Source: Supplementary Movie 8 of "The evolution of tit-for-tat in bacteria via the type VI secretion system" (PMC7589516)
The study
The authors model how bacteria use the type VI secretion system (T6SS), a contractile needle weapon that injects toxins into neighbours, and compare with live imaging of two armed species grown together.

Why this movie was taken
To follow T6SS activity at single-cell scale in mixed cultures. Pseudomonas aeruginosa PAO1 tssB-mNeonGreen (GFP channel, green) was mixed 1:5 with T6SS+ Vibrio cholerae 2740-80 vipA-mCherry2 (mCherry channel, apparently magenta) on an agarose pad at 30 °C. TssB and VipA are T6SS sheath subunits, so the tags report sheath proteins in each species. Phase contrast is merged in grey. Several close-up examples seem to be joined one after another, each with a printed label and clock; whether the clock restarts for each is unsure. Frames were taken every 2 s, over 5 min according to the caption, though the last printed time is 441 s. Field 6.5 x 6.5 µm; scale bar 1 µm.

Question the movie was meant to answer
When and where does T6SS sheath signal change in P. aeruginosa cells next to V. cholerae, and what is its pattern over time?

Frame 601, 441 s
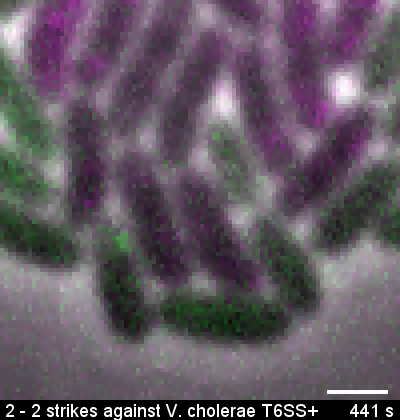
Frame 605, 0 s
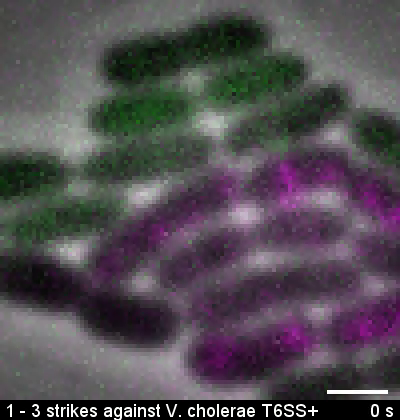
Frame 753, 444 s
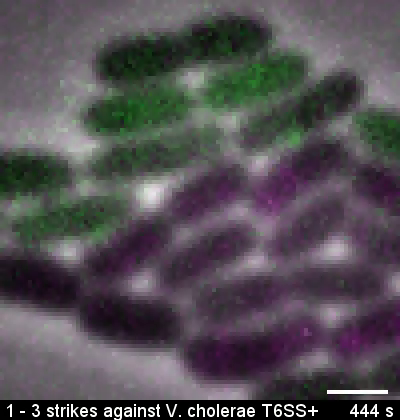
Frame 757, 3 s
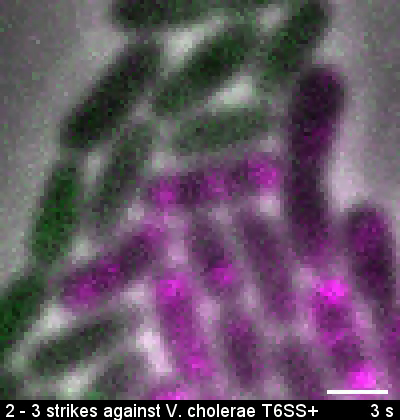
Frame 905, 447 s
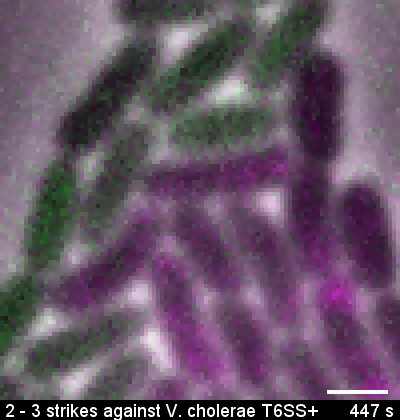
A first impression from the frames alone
Separate P. aeruginosa in one field seem to fire together. In the 12 s sampling behind the notes, two front-row rods in the fifth encounter are quiet until 288 s. Both then form TssB foci from 288 s and both are lit again around 360 to 372 s. In the fourth encounter two replying rods peak together at 237 s. In the tenth, two rods peak at about 51 s. In the twelfth, two or three rods are lit near 165 s and again near 309 s. Each cell is thought to answer its own local hit, so replies should be independent unless something is shared, such as colony movement changing many contacts at once, a diffusible damage cue, or light exposure. Coarse sampling and long-lived foci make chance overlap likely, and a field-wide focus change could brighten all spots together, so synchrony is only a hypothesis.

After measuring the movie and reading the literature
Neighbouring bacteria firing together: no general synchrony
Two neighbouring Pseudomonas cells really do start counter-firing in the same short interval of one clip, but in two wider full-rate fields of the same experiment, cells near each other start firing together no more often than chance predicts.

P. aeruginosa builds its H1-T6SS where it has been damaged, so separate front cells are expected to reply independently unless they share a trigger. The first reader saw pairs that seemed to reply together.

The deciding test, encounter 5 at full frame rate, cannot be run: only every fourth frame is available and the clip is not in Movie 6. What follows is about general synchrony, not the cause of one pair.

The encounter 5 pair is real. Two rods about 3.2 um apart are dark, light up in the same sample (288 s), and light up again at 348 and 360 s; r=0.72. Focus, green level, non-replying cells and local movement are steady. Encounters 4 and 12 also share onset samples; encounter 10 does not. The printed clock runs 3 s per frame against 2 s in the caption, so a sample is probably 8 s.

Movie 8 alone is ambiguous. Counting one twice-filmed cell once, same-sample onsets are 7 against 3.9 (p=0.089) and 14 against 11.5 with one sample of slack (p=0.24). But 2 of 21 pairs have r>=0.7 where 0.08 are expected (p=0.002). The clips were chosen for activity, which weakens these p values.

Movie 6 is the better test: same mixture, two fields, every frame, with a detector that found nothing in the T6SS- control. Among 106 onset candidates at 52 sites, nearby sites started within 4 s of each other 18 times against 23.9 expected (p=0.94). Merging foci up to 20 px and a stricter threshold change nothing (14 vs 13.9). Coupling of 20% of onsets would have been seen with power 0.91-0.99 at 4 s; 10% could be missed. Matching traces occur between unrelated fields too (10 of 396, against 4 of 87 nearby). Sites repeat about every 48 s, so double matches are ordinary (4 vs 3.6).

Results against simple independence: below 50 px joint onsets are too few (2 vs 9.7 within 8 s), unexplained; at 50-100 px the stricter threshold leans upward (14 vs 10.3, p=0.135); distant first onsets are mildly high (p=0.047).

I conclude that general synchrony is not supported in these fields; chance overlap is most likely (about 80%). A shared V. cholerae trigger in one or two pairs stays open (about 12%), though no VipA rise precedes encounter 5.

Fig. 4, Supplementary Fig. 6 and the text read contain no timing between cells. The nearest opened work is dueling, correlated firing between P. aeruginosa that fire at each other (PMC11323562). Nothing positive is left as new.

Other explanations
1. Shared local trigger (one V. cholerae event reaching both rods) in encounter 5 and perhaps encounter 12 at 309 s: about 12%. For: joint first onsets; r=0.72 in both; 2 of 21 pairs p=0.002; in encounter 5 both rods touch adjacent V. cholerae. Against: no VipA rise next to either site just before 288 s (12, 13, 15 left; 16, 14, 16 right); no excess in Movie 6. Untested at full rate.
2. Mechanical shock: about 3%. AFM indentation triggers assembly within seconds (PMC11881912). Against, encounter 5 only: displacement <=0.2 display px and no jump.
3. Diffusible cue or light: about 3%. Against: no bursts and no nearby excess in Movie 6; 0 onsets with T6SS- prey in Movie 7, so imaging light alone does not start firing. For: at >6.5 um, first onsets are mildly high, 33 vs 28.5, p=0.047 (+/-4 s) and 48 vs 42.2, p=0.037 (+/-8 s), but 63 vs 60.4, p=0.28 at +/-12 s.
4. Focus, exposure or bleach-correction step: about 1%. Flat controls in encounter 5; not checked cell by cell in the others.
5. Sister-cell dueling: about 1%. The encounter 5 foci are about 3.2 um apart on V. cholerae-facing sides.

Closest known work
PMC11323562 (passages opened) is nearest: it defines dueling as spatially and temporally correlated sheath assembly, contraction and disassembly in two neighbouring P. aeruginosa, initiated by H2-T6SS. Same: timing of H1-T6SS between neighbours. Differs: those cells fire at each other; here separate cells face V. cholerae. What is left as new: no positive finding, only a bounded negative (no excess joint firing in two fields) and one or two unexplained pairs.
PMC11881912 (passages opened): local assembly within seconds of AFM damage; no neighbour timing in the passages read.
PMC4348357 (passages opened): diffusible kin-lysis cue raising H1-T6SS expression, not synchronous firing.
PMC6657622 (passages opened): TssK/TssB timing within cells.
PMC3557511 and PMC3616380 (original dueling and tit-for-tat papers): not in the open collection.

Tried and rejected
Locating the Movie 8 clips in Movie 6: no match. A first detector on green minus red picked up magenta VipA foci and static structures; replaced by one needing a green rise without a red change in a green cell (0 onsets in Movie 7). Montages showed mostly real foci, with doubtful or repeated low-score ones, hence the stricter-threshold repeat. First-onset excess beyond 6.5 um (33 vs 18.6, p=0.003) is mostly front-loading: permuting first onsets leaves 33 vs 28.5, p=0.047; within 6.5 um 4 vs 8.5. I first thought the deficit of joint onsets at <=50 px was split moving foci; merging to 20 px does not remove it at the lower threshold, so that explanation is not sufficient and the deficit is unexplained; at the stricter threshold it is weaker (2 vs 5.3, p=0.075 at +/-8 s). Sites are separated by distance, not by segmented cells, and not restricted to V. cholerae-facing ones.

